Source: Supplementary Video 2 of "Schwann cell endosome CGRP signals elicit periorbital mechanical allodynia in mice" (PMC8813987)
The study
The authors ask how the neuropeptide CGRP, acting on its receptor (CLR/RAMP1) in Schwann cells, contributes to facial pain hypersensitivity, using mice and cultured human and mouse Schwann cells.

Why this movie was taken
It is the vehicle-treated control in a set that also includes cells given endocytosis inhibitors. Live primary human Schwann cells, preincubated with vehicle for 30 min, express Rab5a-GFP, a marker of early endosomes (cyan, labelled "Endosomes"). TAMRA-CGRP, CGRP carrying a red fluorescent dye, is added at 1 µM (printed label) after a 2 min baseline. Left panel: TAMRA-CGRP alone (red). Right panel: the same field with TAMRA-CGRP and Rab5a-GFP merged. Confocal imaging, one image every 15 s according to the methods; the printed clock runs from -02:00 to 30:00 min. Scale bar 20 µm. White circles, where present, were drawn by the authors and mark the same positions in both panels.

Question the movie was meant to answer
Where does the TAMRA-CGRP signal appear over time after it is added, and how does its position relate to that of the Rab5a-GFP endosomes?

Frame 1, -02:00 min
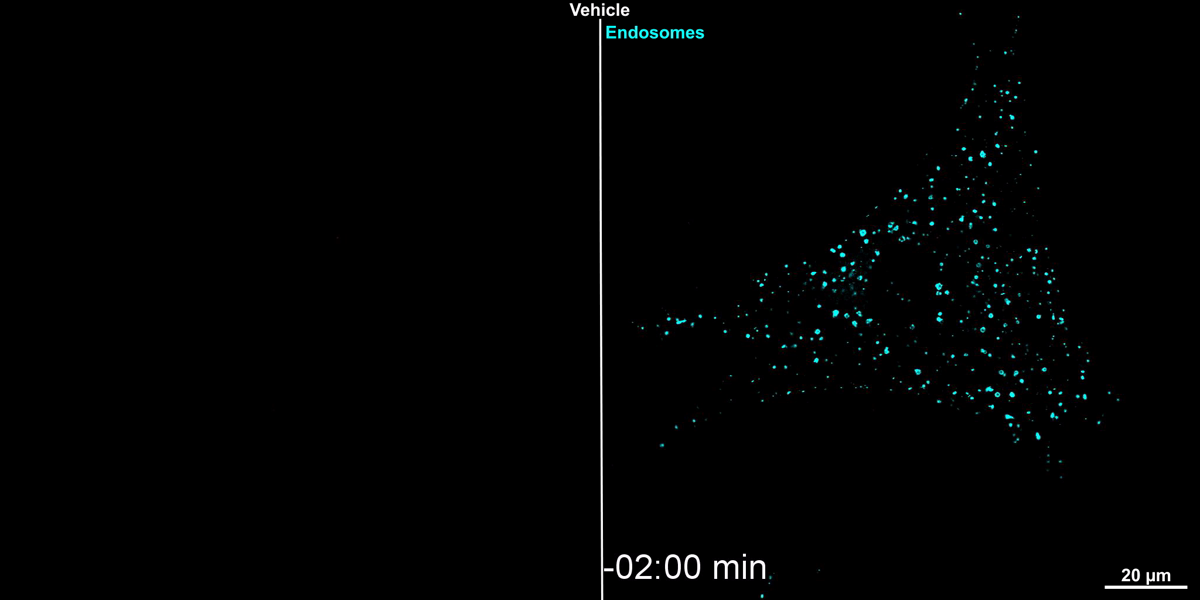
This human Schwann cell is at rest but already running a busy early endocytic system, with no labelled ligand in it yet. Rab5a is a small GTPase that, in its GTP-bound form, sits on early endosomes and recruits the machinery for tethering and fusing incoming vesicles. Here Rab5a-GFP marks hundreds of separate puncta, spread from the cell body into its tapering processes. The larger ones resolve as rings because Rab5a coats the limiting membrane and not the lumen; overexpressed Rab5a may have enlarged some of them. A gap with few endosomes in the cell body is probably the nucleus.

CGRP, which in tissue is released by sensory nerve fibres, binds CLR/RAMP1, a Gs-coupled receptor that raises cAMP. In other cells, the activated receptor recruits β-arrestins, enters through clathrin- and dynamin-dependent endocytosis, and can keep signalling from endosomes. Adding TAMRA-CGRP will test whether this cell binds the peptide and carries it into Rab5a compartments. The peptide's dye follows the ligand, so it reports receptor position only while the two stay bound.

The TAMRA channel is essentially empty, so the cell contributes little autofluorescence and later signal can be attributed largely to the added peptide. The endosomes therefore exist before stimulation, and their presence alone is not a CGRP response.

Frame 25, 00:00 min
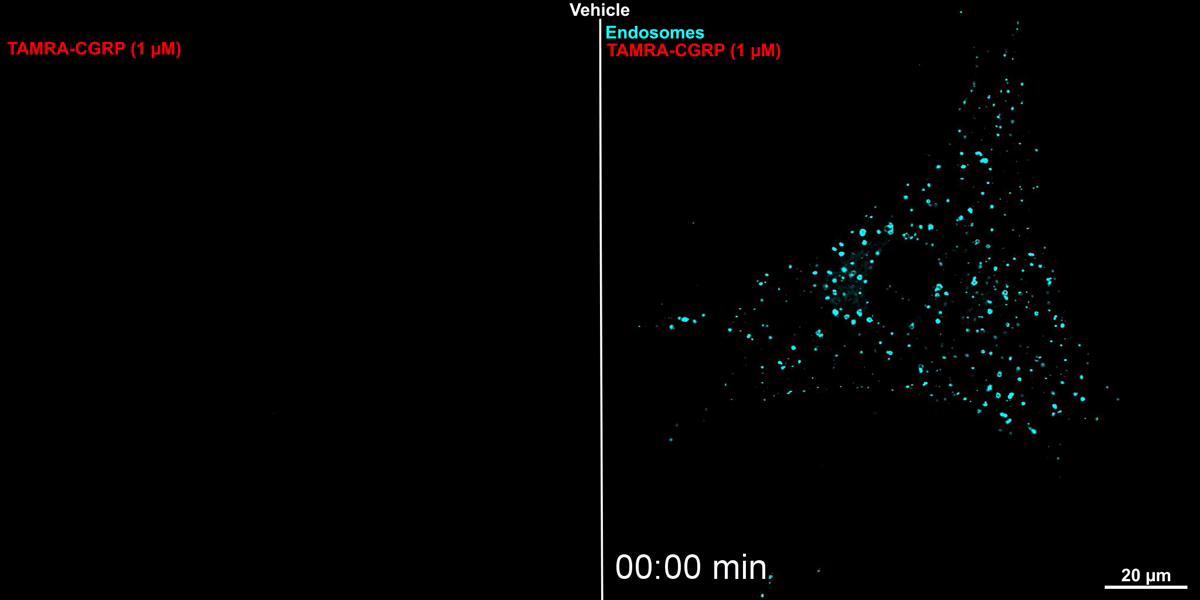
The early endosomes keep rearranging without ligand, which sets the baseline for judging any CGRP effect. Over these two minutes many Rab5a puncta shift by small steps while others, including pairs beside the nucleus, nearly hold their place. This fits endosomes alternating between tethered pauses and short motor-driven runs on microtubules, though the tracks themselves are not labelled.

The clearest trend is beside the nuclear gap, where larger endosomes encircle a faint Rab5a haze that gradually strengthens. This is probably the centrosome–Golgi region, where inward dynein transport gathers endosomes; the haze may be small unresolved vesicles or Rab5a on Golgi-area membranes. A slight focus drift could also reveal it, and the sharper nuclear gap fits that. Either way, it precedes the peptide and cannot be a CGRP response.

TAMRA-CGRP is marked as added now, but neither the cell surface nor the endosomes show signal yet, so detectable binding and uptake still lie ahead.

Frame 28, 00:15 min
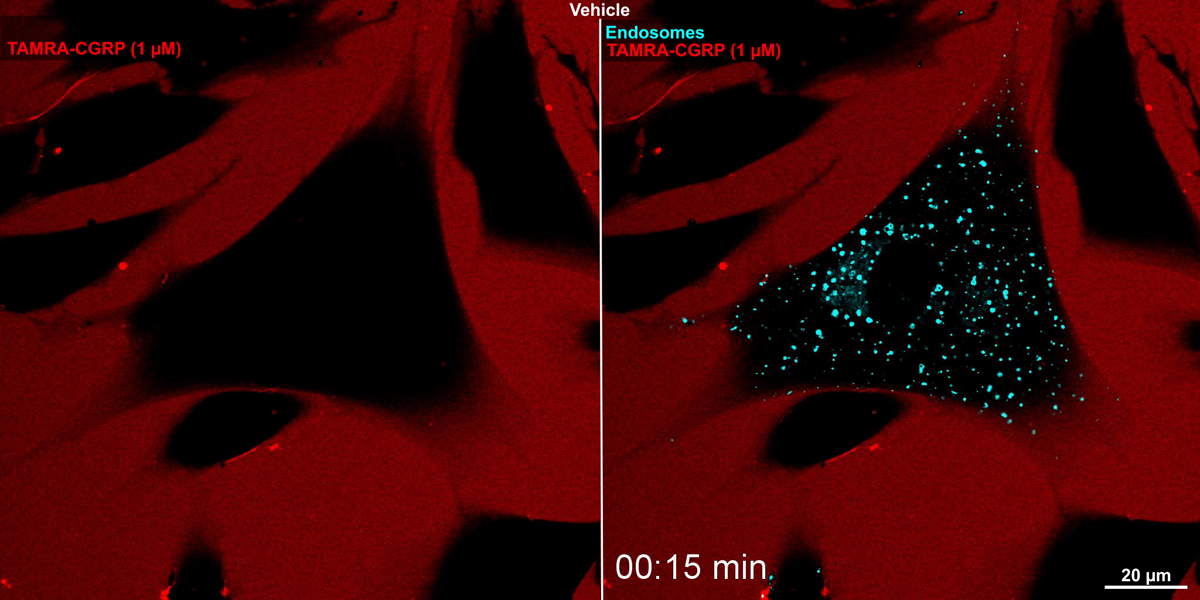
TAMRA-CGRP has now reached the cells but is almost entirely still outside them. Within one imaging interval the peptide fills the medium, while the Rab5a-GFP cell and its unlabelled neighbours stand out as dark silhouettes. This is expected for a charged peptide of 37 residues that cannot cross an intact membrane and needs endocytosis to enter. The silhouette fades gradually at the cell's lower corners, where thin, spread margins probably share the optical section with medium; Rab5a puncta there overlie peptide signal without necessarily containing it.

The Rab5a endosomes in the cell body show no clear TAMRA signal, so detectable uptake has not begun. Receptor binding may already be under way, but free peptide would mask a weak surface signal. Brighter lines and specks along some neighbours' edges could be bound peptide, or aggregates and adsorption to debris.

The haze beside the nucleus is stronger, and a second patch appears across from it. Addition probably shifted focus slightly, so this is not good evidence of a CGRP response.

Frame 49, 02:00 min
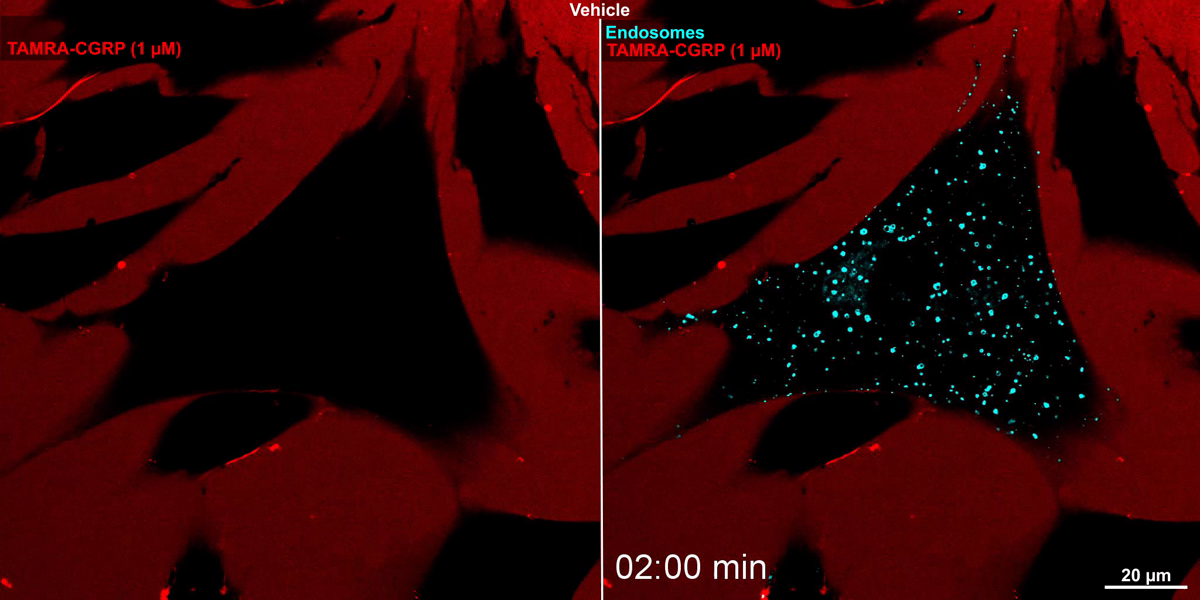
The cell still keeps TAMRA-CGRP outside at two minutes, with no clear signal in its Rab5a endosomes. Receptor-driven uptake takes minutes: ligand must bind, clathrin pits must form and pinch off, and many vesicles must fuse with Rab5a endosomes before cargo accumulates. A little peptide may already be inside, too dim to register at a display range set by the bright medium.

The peptide-free silhouette widens into the thin lower corners, and Rab5a puncta there now lie over dark cytoplasm, so their earlier overlap with peptide was probably medium sharing the optical section. The nuclear gap becomes less distinct as puncta appear across it, and a row of endosomes emerges in a fine process at the upper tip. Together these suggest focus settling toward the substrate, more than spreading or endosome redistribution. A line along one neighbour's edge brightens, compatible with surface binding or adsorption, but it does not show uptake.

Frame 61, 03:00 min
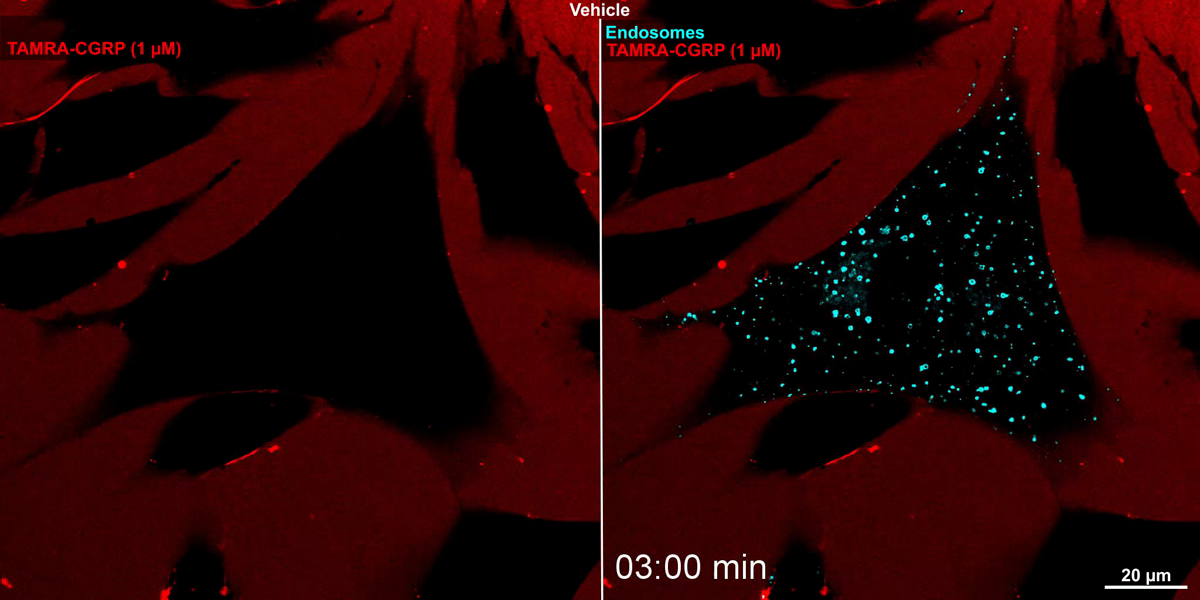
The cell is still in the lag before detectable uptake: at three minutes its cytoplasm stays dark for TAMRA-CGRP, and no Rab5a endosome clearly contains peptide. Any ligand that has bound CLR/RAMP1 and entered is probably divided among small vesicles, below what this display can show.

The first hints of concentrated peptide are at the periphery. Tiny specks show a little more clearly along the cell's left margin and process, and a new speck appears just beyond its lower corner at about 02:15, then persists with small shifts. These could be ligand gathered on thin membrane or in the first vesicles, but aggregates settling from the medium would look similar, and none clearly coincides with a Rab5a ring.

The Rab5a endosomes keep making short moves and regrouping, much as before the peptide was added, with the larger ones still around the perinuclear haze. Early endosome traffic therefore shows no obvious response to CGRP yet.

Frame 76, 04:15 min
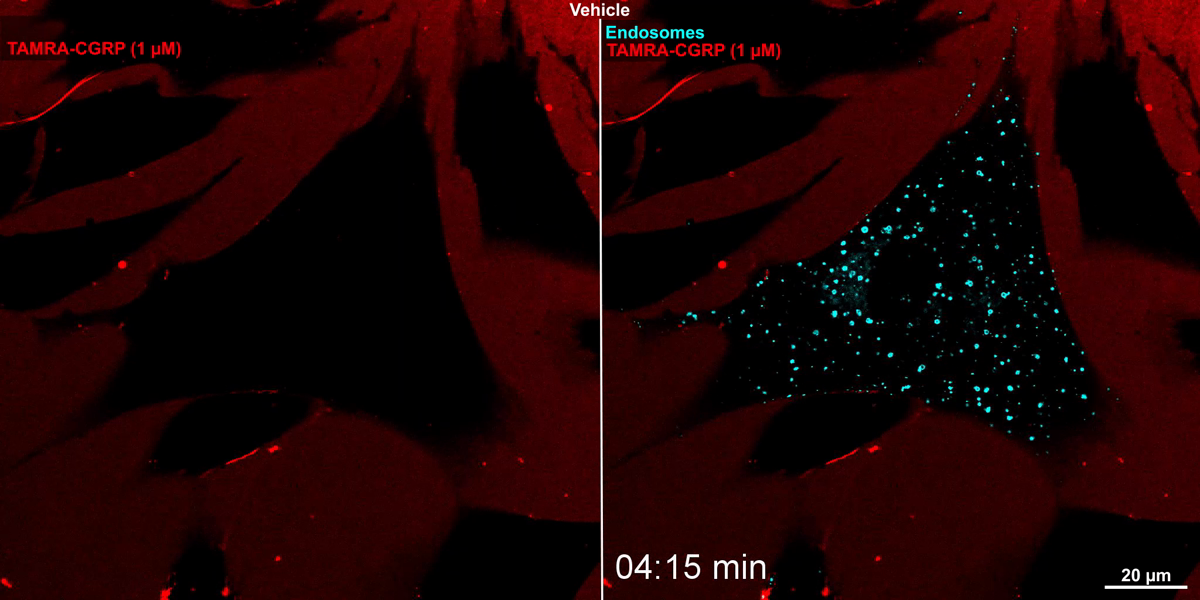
The Schwann cell is at the very start of detectable uptake. Its cytoplasm stays dark for TAMRA-CGRP through 04:00, but at 04:15 one or two barely visible specks appear in its upper part, each on a Rab5a endosome. They are so dim that only persistence and brightening would separate them from noise. If real, the lag before detection is about four minutes, and peptide first becomes visible where early endosomes have already gathered it.

A new peptide speck appears at about 03:15 over the open area below the cell, well away from its Rab5a endosomes, and then hardly moves. This makes settling aggregates or adsorption a more likely source for at least some of the earlier specks. The medium has lost more than half of the brightness it had at 00:15. The cell has gained almost nothing, so its own uptake cannot account for the loss; mixing, adsorption, bleaching or focus drift could.

Rab5a endosomes continue their short moves, and a few puncta appear farther out along the left process, compatible with outward transport. The larger endosomes remain around the perinuclear haze, so CGRP has caused no obvious redistribution.

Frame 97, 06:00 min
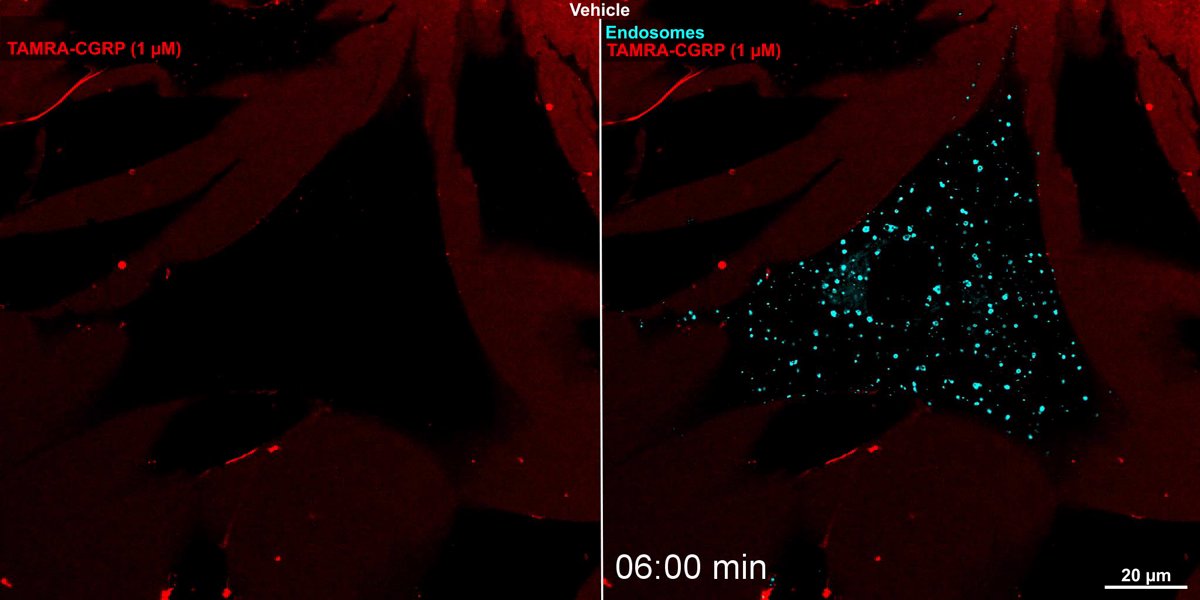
The Schwann cell has begun to take up TAMRA-CGRP, and the first visible peptide already lies in Rab5a endosomes. A handful of faint specks, most of them in the upper cell toward its margin, show from about 04:45. Several persist from frame to frame and brighten steadily to 06:00, as expected of real cargo and not noise. Nearly all coincide with a Rab5a punctum, while only about one endosome in thirty is positive. Peptide probably enters earlier in vesicles too small to see and becomes detectable once early endosomes pool it; the bright medium would also hide peptide bound at the cell surface.

The medium keeps dimming steeply, to roughly a quarter of its starting brightness in much of the field, far more than these few specks could explain.

The Rab5a endosomes keep moving in short steps. Larger rings cluster along the upper side of the nuclear gap, where they could be tethering or fusing, and a short row of small puncta gathers near the right margin from about 05:15. Similar regrouping preceded the peptide, so neither is clearly a CGRP response.

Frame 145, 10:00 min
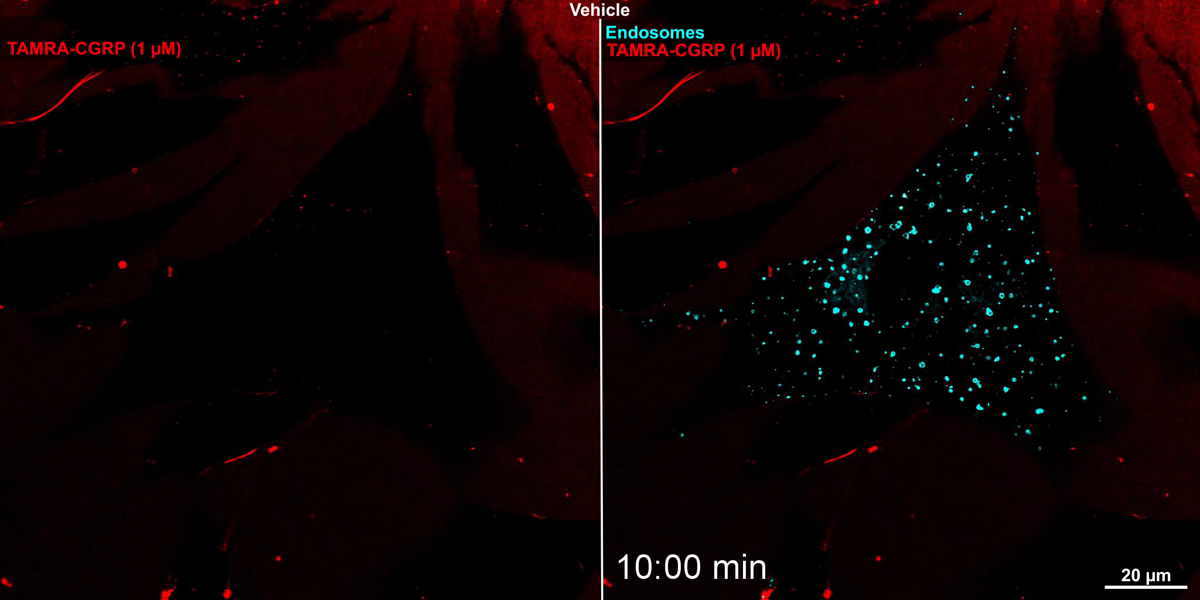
The Schwann cell is now taking up TAMRA-CGRP steadily, and almost all the peptide that can be seen inside it is in Rab5a early endosomes. Its specks multiply from about seven at 06:00 to about thirty by 10:00 and brighten as they do, mostly in the upper part near the margin but now also lower down. About nine in ten sit on a Rab5a punctum, against about one in ten expected by chance. The reverse does not hold: only about one Rab5a endosome in eight has visible peptide, as expected if early cargo is spread unevenly among many compartments.

The brightest specks exceed not only the dimmed medium but also the medium at its brightest around this cell at 00:15, so the cell is concentrating peptide. That fits receptor capture better than simple fluid uptake, though this movie alone cannot show that CLR/RAMP1 is responsible.

Unlabelled neighbours gain similar specks within their dark outlines from about 06:45, so uptake probably does not depend on Rab5a-GFP expression. The endosomes otherwise keep their overall distribution, with large rings still beside the nucleus: cargo is entering the existing network without visibly reorganising it.

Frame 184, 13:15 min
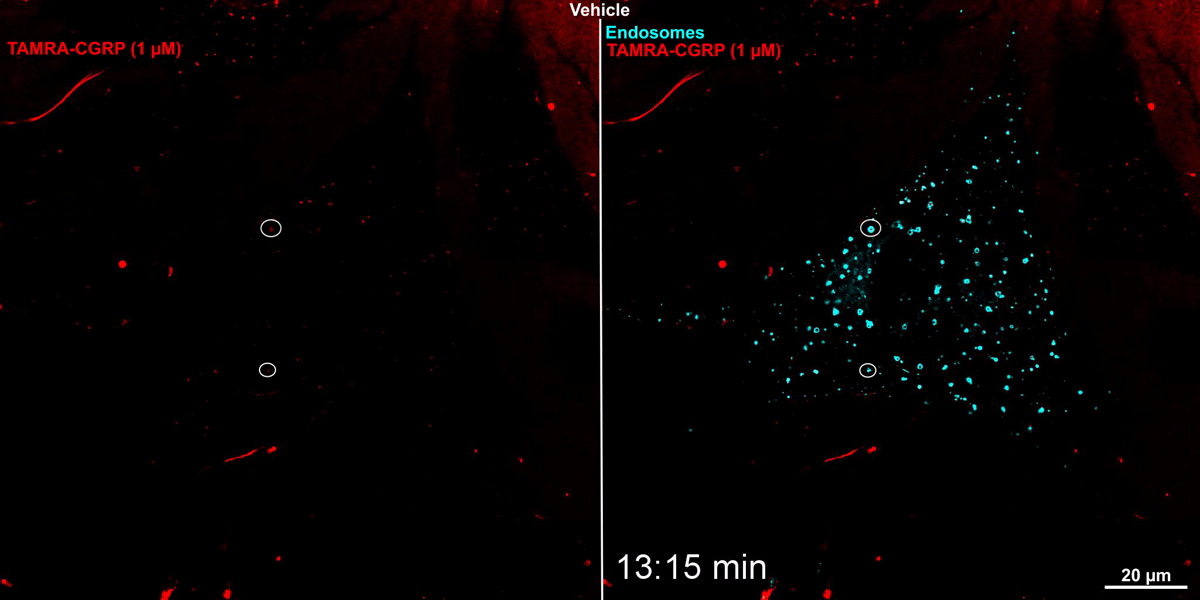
The Schwann cell is loading TAMRA-CGRP into early endosomes across its whole body, including a large one beside the nucleus. The share of Rab5a endosomes with visible peptide more than doubles, from about one in eight at 10:00 to nearly three in ten. The upper circle, drawn by the authors, follows a Rab5a ring about 2 µm across that stays almost in place and carries moderate peptide from about 11:00. Its size and pause suit a compartment collecting cargo as smaller vesicles fuse with it, though no fusion is resolved. The smaller endosome in the lower circle also carries peptide, visible from about 10:30 as a small spot that shifts together with Rab5a. Unlabelled neighbours keep gaining specks too.

The medium, dimming since the first minute, now falls to near zero over most of the field, last at the upper right, where it was brightest from the start. Drift of a slightly tilted focal plane toward the substrate could contribute. The intracellular peptide more than doubles over the same minutes while the Rab5a signal stays level, so it is neither overlying medium nor simply better focus. Rab5a endosomes keep their short moves and overall distribution.

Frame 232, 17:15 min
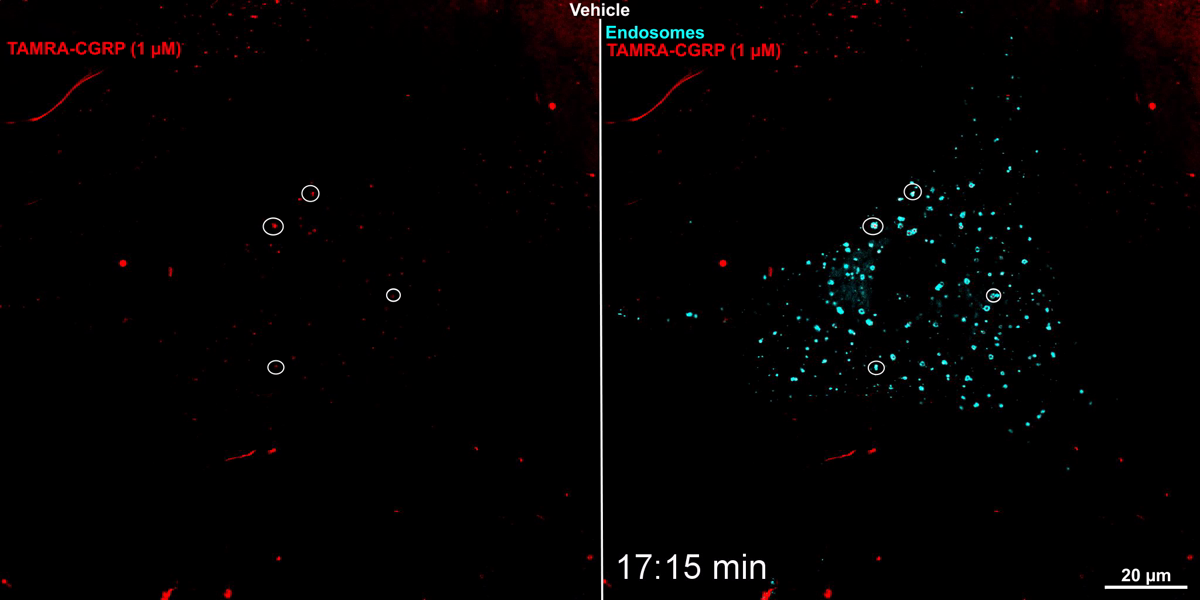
The Schwann cell keeps loading TAMRA-CGRP into existing early endosomes, and the ligand is staying there. The large Rab5a endosome beside the nucleus, moderately positive at 13:15, roughly doubles its peptide by 15:00 and then holds it to 17:15 while the compartment moves only about 1 µm. Delivery by incoming vesicles probably outpaced recycling or maturation at first and then came into balance with them, although the display is close to its upper limit there. A second marked endosome near the upper margin also carries peptide, and the lower one keeps the small spot it already had. The one on the far side of the nucleus is weaker, but from about 16:15 its peptide lies in the hollow of its Rab5a ring, which favours cargo in the lumen, near the limit of resolution. About four Rab5a endosomes in ten are now positive, so loading spreads but remains uneven.

The medium signal at the upper right fades over the same interval. Gain in endosomes while the medium dims argues against overlying free peptide, though it does not identify CLR/RAMP1 as the carrier. Rab5a puncta thin out somewhat toward the upper process, from inward movement or focus drift, but the network as a whole keeps its layout.

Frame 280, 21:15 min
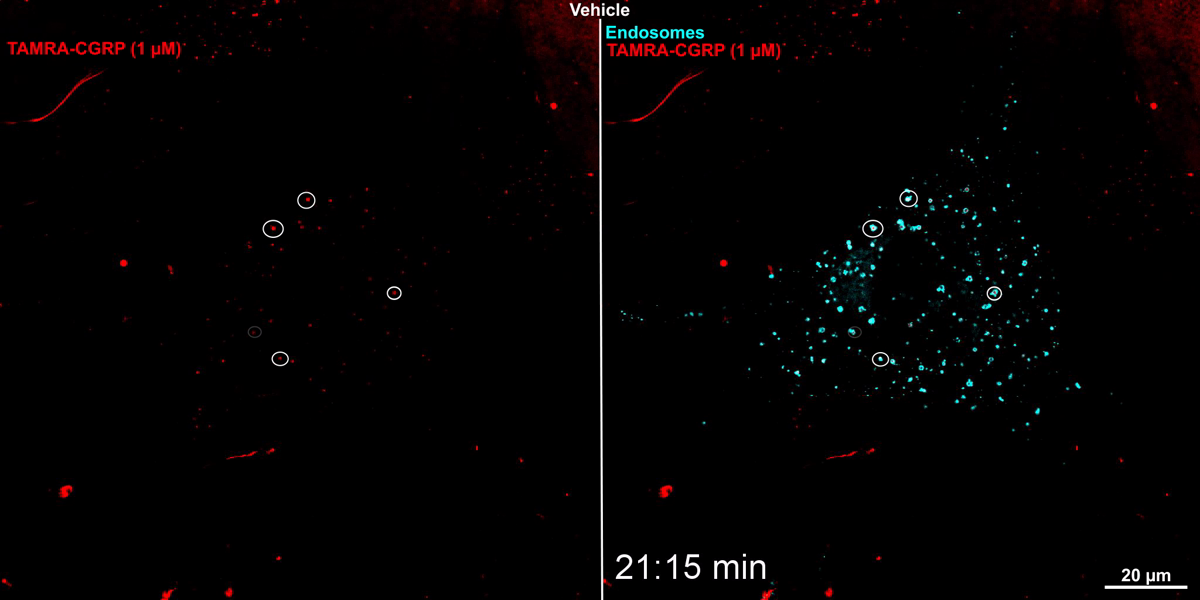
The Schwann cell is filling some of its early endosomes strongly, and peptide travels with the compartments that hold it. The endosome across the nucleus more than doubles its peptide, still within its Rab5a ring. Just inside the upper margin, an unmarked endosome shows a bright peptide core inside a complete Rab5a ring from about 18:15 to 20:15, then dims. Its Rab5a ring blurs as the core is lost, so it may have tilted or slipped partly out of focus instead of emptying. The lower marked endosome shifts about 2 µm, mostly before 18:30, with ligand and Rab5a moving together and the amount of peptide little changed. The large endosome beside the nucleus keeps its cargo.

In the upper marked site, a small, peptide-rich Rab5a endosome approaches a larger, peptide-poor one. They sit less than 2 µm apart at 19:00, touch by about 20:15 and form one compact structure by 21:15, compatible with docking or fusion, though overlap is not excluded.

Nearly half of the Rab5a endosomes are now visibly positive. Medium signal at the upper right is slightly brighter, so a small focus change could contribute to some gains. The large clump that appears away from the cell by 21:15 is probably a peptide aggregate.

